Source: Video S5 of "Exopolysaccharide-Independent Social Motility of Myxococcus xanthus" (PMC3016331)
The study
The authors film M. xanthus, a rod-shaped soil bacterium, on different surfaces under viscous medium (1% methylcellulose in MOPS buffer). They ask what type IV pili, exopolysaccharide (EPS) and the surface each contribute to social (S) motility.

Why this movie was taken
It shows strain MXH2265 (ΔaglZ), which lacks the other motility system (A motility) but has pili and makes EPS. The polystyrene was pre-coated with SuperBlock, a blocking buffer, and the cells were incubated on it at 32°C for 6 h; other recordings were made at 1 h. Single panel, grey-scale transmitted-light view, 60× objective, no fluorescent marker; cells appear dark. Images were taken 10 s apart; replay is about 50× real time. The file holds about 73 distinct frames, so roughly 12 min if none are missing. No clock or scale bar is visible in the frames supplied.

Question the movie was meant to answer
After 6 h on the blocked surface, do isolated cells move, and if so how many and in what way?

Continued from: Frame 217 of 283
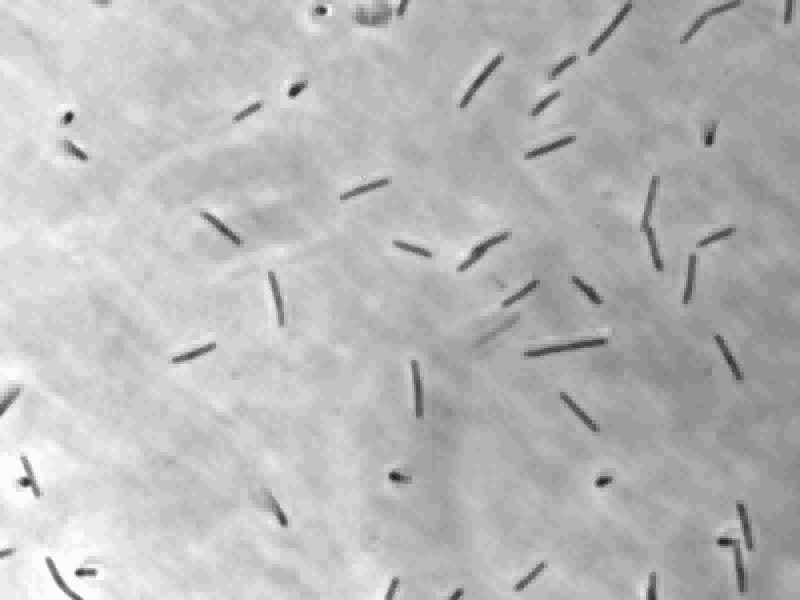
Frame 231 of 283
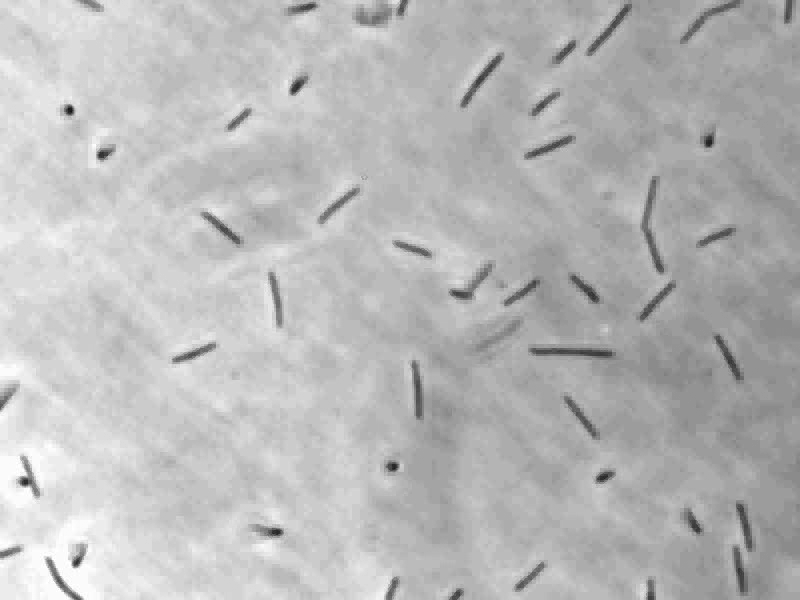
Staggered overlap proves as reversible as the earlier contacts. The pair keeps sliding and shifting together for about 20 s, then folds into a hook within about 10 s. One cell swings out and looks short, probably with one end lifted, while the other stays flat. A pull by the lifting cell's pili in a new direction would explain this, as would loosened adhesion.

The former visitor to the V leaves the short rod beside it, travelling more than half a length at a steady pace while turning by about 35–40°, which carries it past the V's tip; none of its neighbours follow. Another isolated rod moves about half a length along its axis, then pivots abruptly at the end, as if its pulling point had changed.

A pole-held cell between two fixed rods creeps clear while nearly upright, then leans over almost a body length away, again resembling pilus walking. Elsewhere one tilted cell rises upright and another swings roughly 50° about its darker pole. Most movers share a broad direction, but a short rod shifts oppositely before foreshortening, and many flat rods stay fixed.

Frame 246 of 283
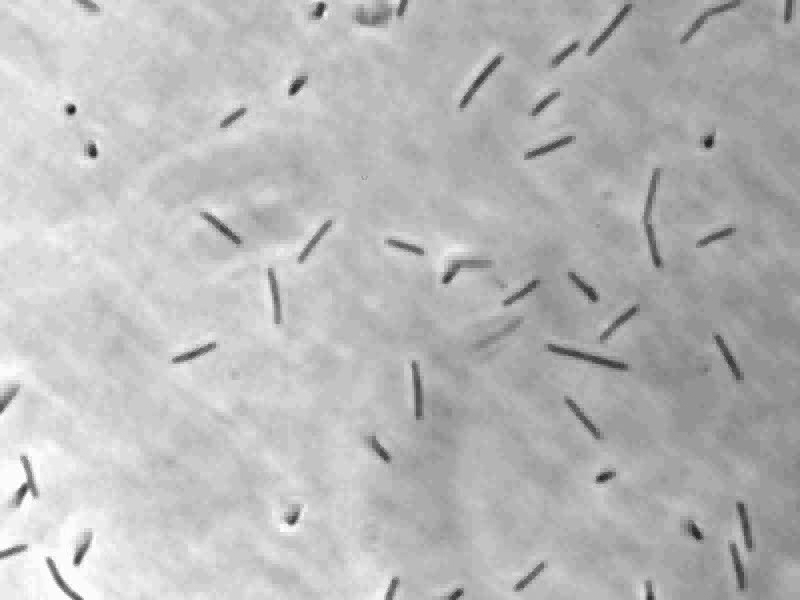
The pole-held cells are again the quickest to change posture, in both directions. A cell that stood upright at the start tips steadily down, travels less than a body length and ends close to flat. Near the top edge, a short rod instead rises onto one pole within about 10 s. The cell below the tipping one swings its free end, then foreshortens and leans the other way as its darker pole creeps. Successive pilus pulls fit, though passive pivoting may contribute.

The hooked pair stays joined but refolds: its short partner rises almost upright at the joint, then leans out on a new side while the flat partner pivots. Contact evidently leaves each cell free to reorient.

The former visitor to the V keeps gliding without reversal for most of a body length and nears the long rod. That rod had already begun to turn about 15° and slide a fraction of its length the opposite way, so drift cannot explain both. Many flat rods stay fixed.

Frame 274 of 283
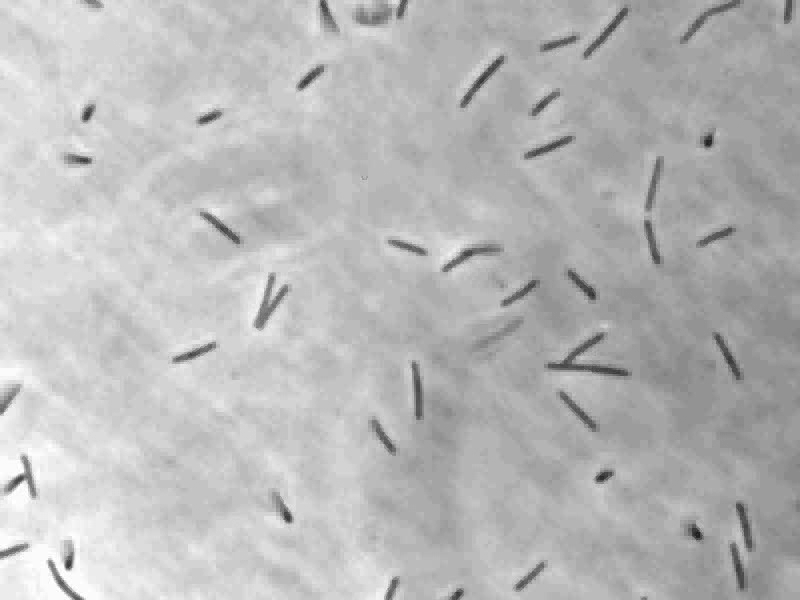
Moving cells again run into stationary ones, and this time both neighbours turn. Over about a minute, the former visitor to the V glides nearly a body length, meets the long rod and slides its leading end along it. The long rod pivots roughly 10°, its nearer end shifting most. Elsewhere another flat rod travels about a body length into a resting cell, which rotates about 25° until they form a narrow V. This traveller is the cell that entered from the far edge early on; it has glided across most of the field, roughly ten body lengths, without reversing. Both travellers were moving before contact, so pilus pulling on the coated surface probably powers them, and the neighbours are pushed or dragged, perhaps through EPS.

Attachments also loosen. The hooked pair opens almost straight as its short partner lies down. The former V-shaped pair, now lying end to end, parts at its joint: its upper partner slides away by about a fifth of a length, against the broad direction of the two travellers.

Pole-held cells keep reorienting. One stands, leans nearly flat, then tilts the other way; another lies down and stays flat. Many rods remain fixed.

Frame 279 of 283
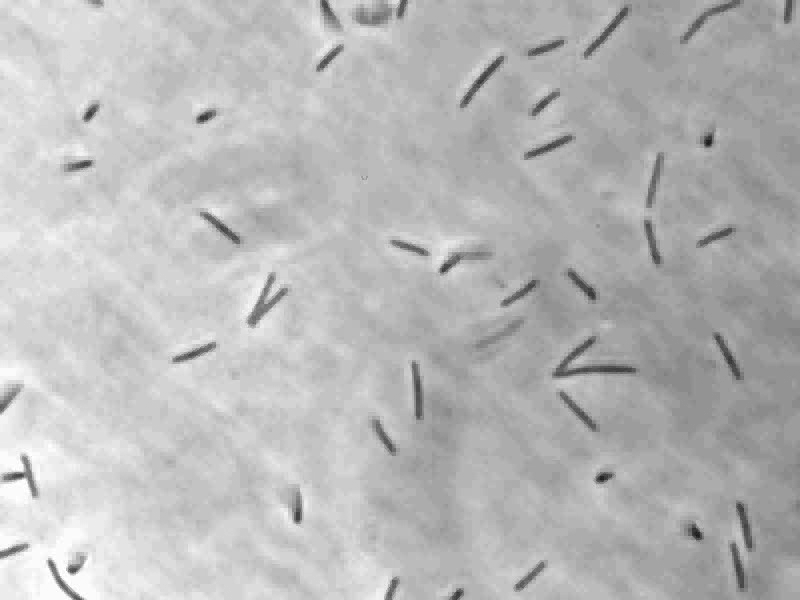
A held cell breaks loose. A short rod that had stood tilted on one pole for about two minutes has just lain down, and within a single imaging step of about 10 s it advances roughly three-quarters of its length along its axis, away from the spot where it was held. That is about twice the pace of the steady gliders. A sudden pilus retraction, or release of a cell already under pilus tension, would explain it; stick-slip movement through EPS has been reported in *M. xanthus* S motility (PMC4731782). Another flat rod slides about a third of a length the opposite way, so bulk drift cannot explain both.

The former visitor to the V keeps advancing about a quarter of a length, while the long rod it touches pivots roughly another 10° and shifts the other way, leaving the two joined near their ends. The visitor's pull probably levers its partner round, though both may be pulling.

In the hooked pair, the short partner foreshortens and its neighbour blurs, so their adhesion is changing again. Several pole-held cells swing 25–45°, one while its darker pole creeps, and another short rod lifts an end. Many flat rods stay fixed.

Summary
ΔaglZ cells lack A motility, so their travel most likely comes from polar type IV pili that extend, grip and retract. Neither pili nor EPS is visible. The file holds 60 distinct images, so at 10 s apart the movie lasts about 10 min.

From the first minute, isolated flat rods glide along their axes, often about a body length in 40–50 s, while neighbours stay fixed. Cells held by one pole swing, stand and lie down. By about 2.5 min (frame 73) some of these also travel. By about 4 min (frame 116) single cells move between flat and upright postures without stopping, and one rod has stopped and reversed.

Contacts form throughout but mostly come apart. Two rods slide past each other at about 2 min (frames 49–73), an overlapping pair splits at about 6 min (frame 174), and another slides out of register at about 7.5 min (frame 217). Near 9–10 min (frames 246–279) arriving rods turn two resting neighbours. No group forms. Roughly half of the starting cells, mostly flat rods, end close to where they began.

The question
The movie partly answers it. Isolated cells clearly do move after 6 h. The best case is one flat rod that enters near frame 30 and crosses most of the field, about ten body lengths in 8–9 min, without reversing; it glides the whole way at a fifth of a body length per 10 s, with no partner. Fixed cells shift by only a few hundredths of a length and other movers go the opposite way, which argues against drift alone, although many share a broad direction. Some cells glide flat and others creep while tilted or upright. Reversal is rare: one rod glides to the field edge, waits about half a minute, then glides back with its other end leading (frames 59–116).

About a third of cells, some 15 of roughly 47, travel a body length or more; this is approximate, because cells enter, leave and merge. The movie cannot show that 6 h of EPS deposition enabled movement, since it contains no 1 h, EPS-minus or pilus-minus comparison. In the paper's separate recording of ΔdifA cells (EPS-deficient in other work, PMC4731782) on blocked polystyrene, far fewer cells shift over the same number of images (2 of 37 against 10 of 39 here by the same measure). That fits a need for EPS, but incubation time there is not stated.

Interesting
First, upright cells travel as well as pivot (frames 73, 116, 198), although earlier work described tethered *M. xanthus* as showing no lateral movement (PMC4731782). This resembles pilus "walking" in *Pseudomonas*. I am confident of the posture changes and travel, moderately so of the cause. Labelling pili, and filming pilA and pilT mutants for passive wobble, would test it.

Second, fixed and moving rods lie side by side throughout, and one cell held on a pole for about two minutes lies down and glides off in a burst (frame 279). Patchy EPS or blocker, or differences in pilus activity, could explain this. The contrast is certain, its cause a guess. EPS staining combined with long tracks would show whether movers follow deposits; adding purified EPS would test whether it frees stalled cells.

Third, touching cells turn resting neighbours yet rarely stay together (frames 198, 274, 279). Contact may transmit force through body pushing or pili gripping EPS, too weakly for group travel. I am fairly sure of the turning, unsure of the link. Mixing pilus-bearing movers with labelled EPS-minus neighbours would separate these.

